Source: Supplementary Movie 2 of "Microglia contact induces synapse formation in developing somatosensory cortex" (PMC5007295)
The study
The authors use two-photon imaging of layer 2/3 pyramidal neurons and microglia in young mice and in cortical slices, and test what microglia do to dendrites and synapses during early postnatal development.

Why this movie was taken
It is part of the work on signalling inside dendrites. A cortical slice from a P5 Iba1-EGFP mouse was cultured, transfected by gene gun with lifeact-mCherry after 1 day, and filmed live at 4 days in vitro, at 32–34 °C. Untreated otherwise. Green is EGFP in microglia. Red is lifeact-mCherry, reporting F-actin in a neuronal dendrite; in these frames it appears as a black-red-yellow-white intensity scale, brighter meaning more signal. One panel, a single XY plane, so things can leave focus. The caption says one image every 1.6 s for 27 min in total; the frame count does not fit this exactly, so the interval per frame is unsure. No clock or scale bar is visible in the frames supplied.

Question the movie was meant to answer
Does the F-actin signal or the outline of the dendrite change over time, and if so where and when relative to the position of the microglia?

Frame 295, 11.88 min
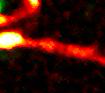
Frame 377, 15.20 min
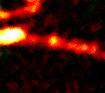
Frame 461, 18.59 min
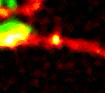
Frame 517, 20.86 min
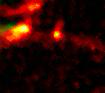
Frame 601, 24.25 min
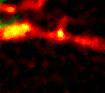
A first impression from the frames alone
A second microglial approach, stopping short of the focus, comes just before the thread becomes continuous. Seen: one EGFP lobe grows along the shaft toward the focus at about 16.9-17.7 min and withdraws by about 18.0 min. At 17.70 min the focus sits in a broadened lifeact hump on that side. The thread is more continuous from about 18.0 min and strong at 19.28 min. Inference: the two steps could have different triggers, with early contact priming the focus and the later approach, through a diffusible signal or out-of-plane touch, promoting elongation. The visible lag here is under a minute, far shorter than the lag after the first contacts. Spikes were already flickering from 13.2 min, so coincidence is a strong alternative.

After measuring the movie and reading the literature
Microglial near-pass precedes final growth of dendrite spike
In one movie, a microglial lobe came within roughly a micrometre of a bright actin spot on a nerve-cell branch just before the faint spike there became solid, but the spike had begun minutes earlier, so this single near-pass cannot show that the microglia caused it.

The biological question is whether a filopodium that starts at a contact-primed actin spot needs a second microglial visit to finish growing. The evidence is one filopodium in one movie, and the decisive tests (repeated approaches, z-stacks, blocked signalling) cannot be run on it.

The lobe is seen. After the touching contacts of about 2.5-8.5 min, EGFP leaves the focus. A faint cloud returns at 15.6-16.6 min, then a strong lobe reaches out at 17.2-17.95 min and retreats. Its edge stops 13.5-19 pixels from the focus depending on threshold, about 1.1-1.5 micrometres. In this plane it does not touch.

The consolidation is seen too. In a strip 10-13 pixels above the focus, signal sits at 70-79 from 13 to 17.2 min, is about 90 during the lobe, and steps to 143 at 18.0 min and 195 by 19-19.5 min. Shaft and focus brightness do not change across 18.0 min, so an abrupt change of plane does not explain the step. Slower focus drift may inflate brightness after about 18.5 min. The hump at 17.70 min is within noise, with the same value before the lobe.

Cause is untested, and most measurements lean against it. Only 1 of 2 EGFP approaches was followed by a rise. The thread was above baseline from about 11.3 min, stepped up at 13.7 min with no EGFP near, and was rising at 16.3-17.2 min before the lobe. Depending on the strip, 18-69% of random times would be followed within a minute by as large a step. Correlation at lags under 1.1 min is not significant; longer lags look better only through this one event. The thread does not grow toward the lobe.

The paper plots this event without discussing it in the passages read. Its Fig. 2h places filopodium onset at about 16 min, before the lobe, and the red trace rises again from about 17.7 to 19.5 min. The dip at 17.7 min is not reproduced by my boxes. Its scheme has one contact. Movie 1 shows one contact and then a filopodium, but cannot test the lag.

The nearest outside result is spine elongation just after actual microglial contact in hippocampal slices. Actin patches preceding filopodia, and separable initiation and elongation, are known without microglia. What would be new is only the non-touching near-pass.

My judgement: chance timing on stepwise growth is most likely (about 65%); a causal second approach is possible (about 20%).

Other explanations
1) The returning microglia promotes elongation by a diffusible signal or unseen out-of-plane touch; about 20%. For: lag under 1 min, lasting step, not a plane change at 18.0 min. Against: 1 of 2 approaches, no visible touch, thread already rising, chance 18-69%, no directed growth. Untested mechanism.

2) Focal or tissue drift; about 8%. For: the far shaft falls from about 280 (16-17 min) to 166 (20-20.5 min) and the dense accumulation dims while the thread brightens, so brightness after about 18.5 min may be partly plane. Against: shaft and focus are unchanged across 18.0 min, the upper branch is steady, and the thread persists when the shaft recovers at 22-24 min (169 in the 10-13 px strip). Bleaching cannot brighten a thread.

3) The microglia is drawn to the dense accumulation or growing site, so causation is reversed; about 7%. The lobe spreads over the dense accumulation, which fits; the thread rising at 16.3-17.2 min before the lobe also fits. No further test possible.

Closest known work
PMC5007295 (source, opened): same movie; contact, then actin, then filopodium, with the two-part trace plotted; no second, non-touching approach described in the passages read.
PMC5964317 (opened), nearest outside paper: hippocampal slices, spine length peaks just after microglial contact (n=13 spines) and spine head filopodia extend toward the process. Same: slice, short lag, elongation. Differs: actual contacts, several events, mostly spine heads, directed growth. Left as new here: only a single non-touching near-pass before consolidation of an existing shaft filopodium.
PMC4381785 (opened): actin patches precede 89% of exploratory dendritic filopodia, in cultured neurons and not tied to microglia; supports the ordinary explanation.
PMC9998662 (opened): initiation by MIM and Arp2/3 separable from EVL-driven elongation.
PMC7470825 (not opened; abstract): photodamage lengthens microglia-neuron contacts and raises new filopodia in adult brain.
PMC9885322 (not opened; abstract): no microglial Bdnf detected in motor cortex.

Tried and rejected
Nearest-EGFP distance gave false 5 px contacts because the focus's yellow LUT colour enters the green channel; replaced by a search restricted to the left of the focus. Repeated or alternating frames: none found. Plane change as the cause of the 18.0 min step: not supported; my first view gave this rival more weight. Hump as a response: rejected. Lag correlation to 2.1 min looked significant but rests on one event with the peak at the window edge, so not used. Strip position matters: the farther strips show the 18.0 min step more clearly than the first strip did, which goes against my chance reading. Windows and thresholds were chosen after viewing; every second frame was available; display values, not raw intensities.

